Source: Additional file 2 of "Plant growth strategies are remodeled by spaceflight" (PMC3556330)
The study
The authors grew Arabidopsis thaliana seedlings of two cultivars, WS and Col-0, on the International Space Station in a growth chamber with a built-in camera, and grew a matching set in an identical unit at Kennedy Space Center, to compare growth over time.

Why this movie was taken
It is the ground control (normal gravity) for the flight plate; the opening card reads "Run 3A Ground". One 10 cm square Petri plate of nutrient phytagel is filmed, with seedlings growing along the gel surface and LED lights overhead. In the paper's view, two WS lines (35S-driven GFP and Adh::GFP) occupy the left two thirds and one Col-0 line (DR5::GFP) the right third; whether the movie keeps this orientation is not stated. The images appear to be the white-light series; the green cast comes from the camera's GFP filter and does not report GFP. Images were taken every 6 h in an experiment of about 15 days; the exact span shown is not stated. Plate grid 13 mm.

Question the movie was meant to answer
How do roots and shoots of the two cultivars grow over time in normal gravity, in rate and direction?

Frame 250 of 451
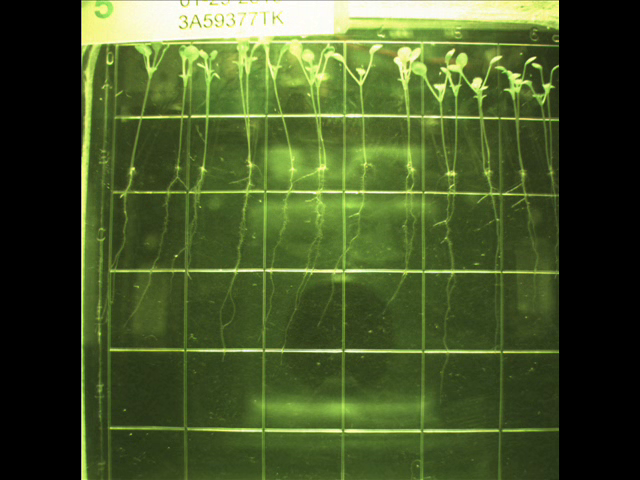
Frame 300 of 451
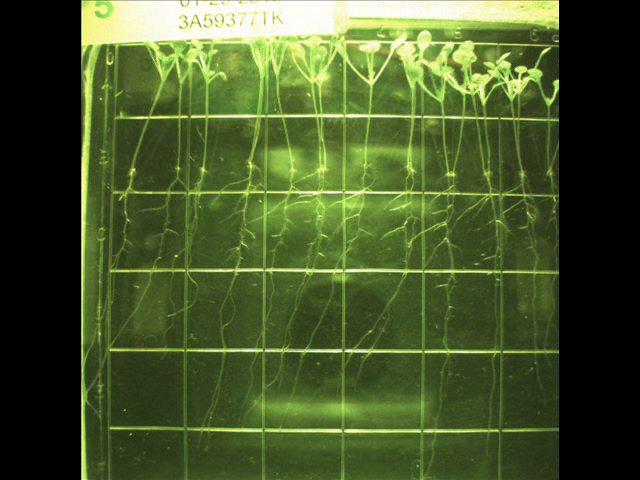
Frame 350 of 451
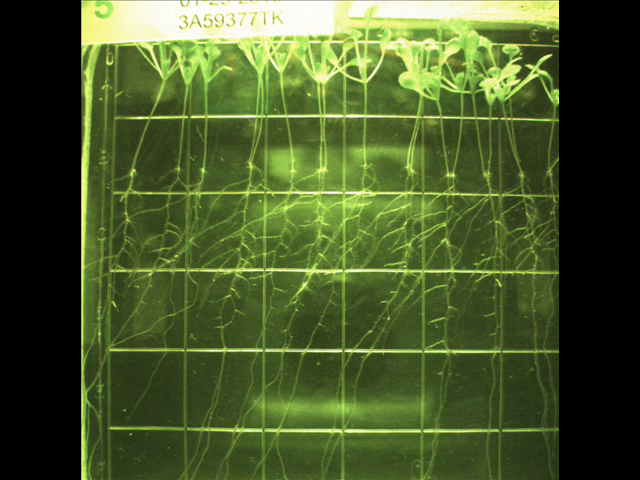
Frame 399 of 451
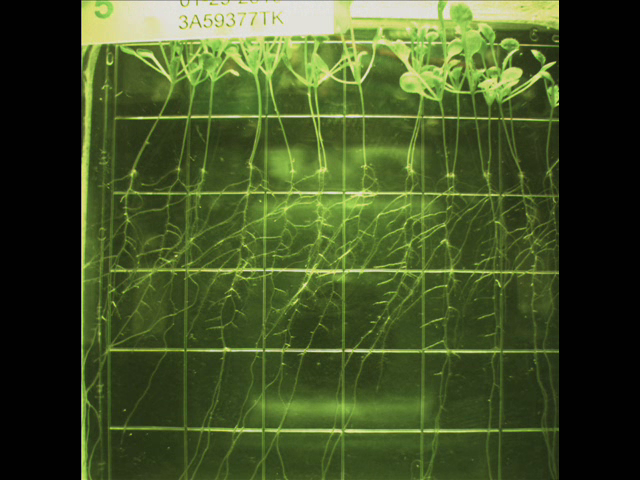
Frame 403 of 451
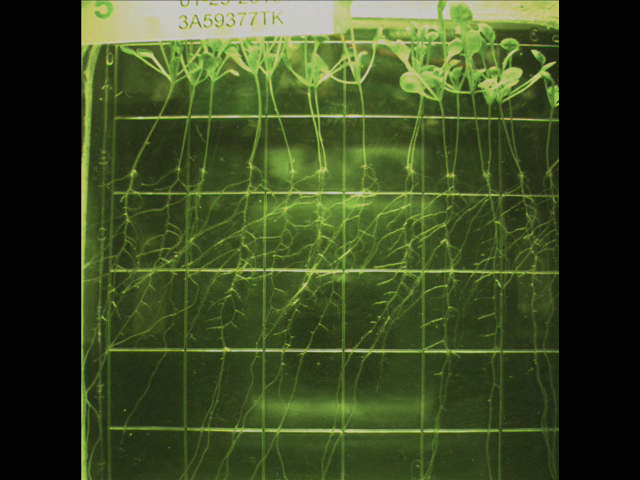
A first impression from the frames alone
Lateral roots of both presumed cultivars share a sideways bias toward the labelled end, uncoupled from the slant of their own primary. Seen: most long laterals slope toward the labelled end, and many lower laterals on the nearly straight ninth and tenth primaries do the same. Known: laterals normally emerge on both flanks, convex sides of bends are favoured, and laterals hold a non-vertical set-point angle. None of these predicts one shared side on straight roots. Inference: either initiation or later steering of laterals responds to a surface, light, moisture or touch cue even where the primary barely responds, so skewing may be controlled separately in the two root classes.

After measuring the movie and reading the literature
Side roots lean left even under straight roots
On one normal-gravity plate, most new side-root growth (177 of 206 pieces) slopes down to the left in both plant types, even where three Col-0 main roots grow almost straight down, although side roots come out in similar numbers on both flanks.

Arabidopsis roots on a gel surface often slant to one side, called skewing. The source paper measures this for main roots: on the ground plate WS slants left and Col-0 stays near vertical. The first reader noticed side roots of both cultivars leaning toward the labelled (left) end, even on straight Col-0 main roots.

The lean is in the pixels. Between frames 250 and 373, 177 of 206 pieces of new growth slope down-left, 86% in both zones, with a left majority in nine of nine plant-wide strips. The three Col-0 main roots measured tilt only -0.7 to +3.4 degrees. When fainter pieces are admitted the left share falls to 72-73%, so fading right-going roots or noise matter, but the majority remains. The movie holds still after about frame 373.

Do side roots start on one flank, or does their later course differ? Outward-growing structures on six main roots gave 26 left and 24 right. Biased initiation is therefore not supported, though the count is rough and Col-0 alone leans left (18 to 12). The later course differs: left side roots stay shallow and lengthen, while right ones mostly steepen, stop or fade. Active leftward turning is seen only in a minority: two of five traced Col-0 right side roots swing past vertical, both on one plant, and one on a neighbouring plant keeps going right.

In flight the WS zone repeats the left bias (96 of 114), with slanting main roots contributing. The Col-0 zone does not (15 of 26; 24 of 60 at the lowest threshold).

The simplest account is that ordinary surface skewing acts on side roots too, and that Col-0 main roots hide it by following gravity more firmly. Only the directions and counts are seen; the cause is untested, since cell rotation is not visible and no plate was turned. The flight Col-0 result speaks against simple unmasking by a weak gravity response.

I opened all six figures. The paper's figures trace main roots only, and I found no passage on side roots; Fig. 4D shows them without comment. A later paper reports leftward skewing of side roots in both cultivars, right ones crossing the main root. What is left is the near-vertical Col-0 main root beside leaning side roots: three plants on one plate, a modest new case of known behaviour.

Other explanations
1. Unequal visibility, about 15% as main cause and likely a contributor: right-going roots may enter the gel and fade. For: left share falls from 86% to 72-73% at the lowest threshold. Against: still a clear majority there, and detected left and right pieces have similar contrast (threshold 8: WS 14.2 v 14.4, Col-0 15.7 v 14.7). Roots too faint to detect remain untested.
2. Biased initiation on the left flank, about 12%: against, 26 L v 24 R and WS 8 L v 12 R while growth is left. Not excluded for Col-0 (18/12, mostly p10 6/2).
3. Off-centre lamp, airflow or plate tilt, about 8%: one direction along the row is not the fan expected from roots avoiding a central lamp; vertical Col-0 primaries argue against a large tilt; authors judge airflow and temperature unimportant. Grid slope excludes camera roll only; true tilt to gravity cannot be measured.
4. WS laterals overlapping the Col-0 zone: unlikely, since left-going WS roots start to its left.
5. Convex-side placement on bends: would set emergence flank, which is not detectably biased.

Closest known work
PMC11579438 (opened) is nearest: on agar plates (routinely 70 deg) phosphate drives leftward skew of primary AND lateral roots in Col-0 and Ws-4; right laterals cross the main root in both ecotypes at 1250 uM and in Ws-4 already at 625 uM, the half-strength MS level. Same: direction, both ecotypes, laterals from both flanks. Left as new: in three Col-0 plants the laterals lean left while the primaries are near vertical, with no detectable bias in flight. Medium here is phytagel with overhead light; its phosphate level was not found in the text read.
PMC3556330 (source, opened): primary skew only.
PMC3533921 (opened at keywords): passages returned discuss ecotypes' root skewing, none laterals.
PMC7064724 (opened at keywords): skewing genes in spaceflight; no lateral passage returned.
PMC5335621, PMC5979548 (abstracts only): lateral set-point angle and later downward bending, no handedness mentioned.

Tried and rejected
Minimum-cost tracing snapped to grid lines and was discarded; replaced by hand waypoints with ridge snapping. The frame 100-240 orientation control mixes primaries with first laterals and was not used. Biased initiation tested, not supported. Camera roll rejected by grid slope. Visibility tested with lower thresholds and contrast: reduces but does not remove the bias. The first reader's claim that nothing known predicts one shared side is rejected: surface skewing does. The ground-flight Fisher test for Col-0 (p=0.009) pools non-independent segments and is not relied on.

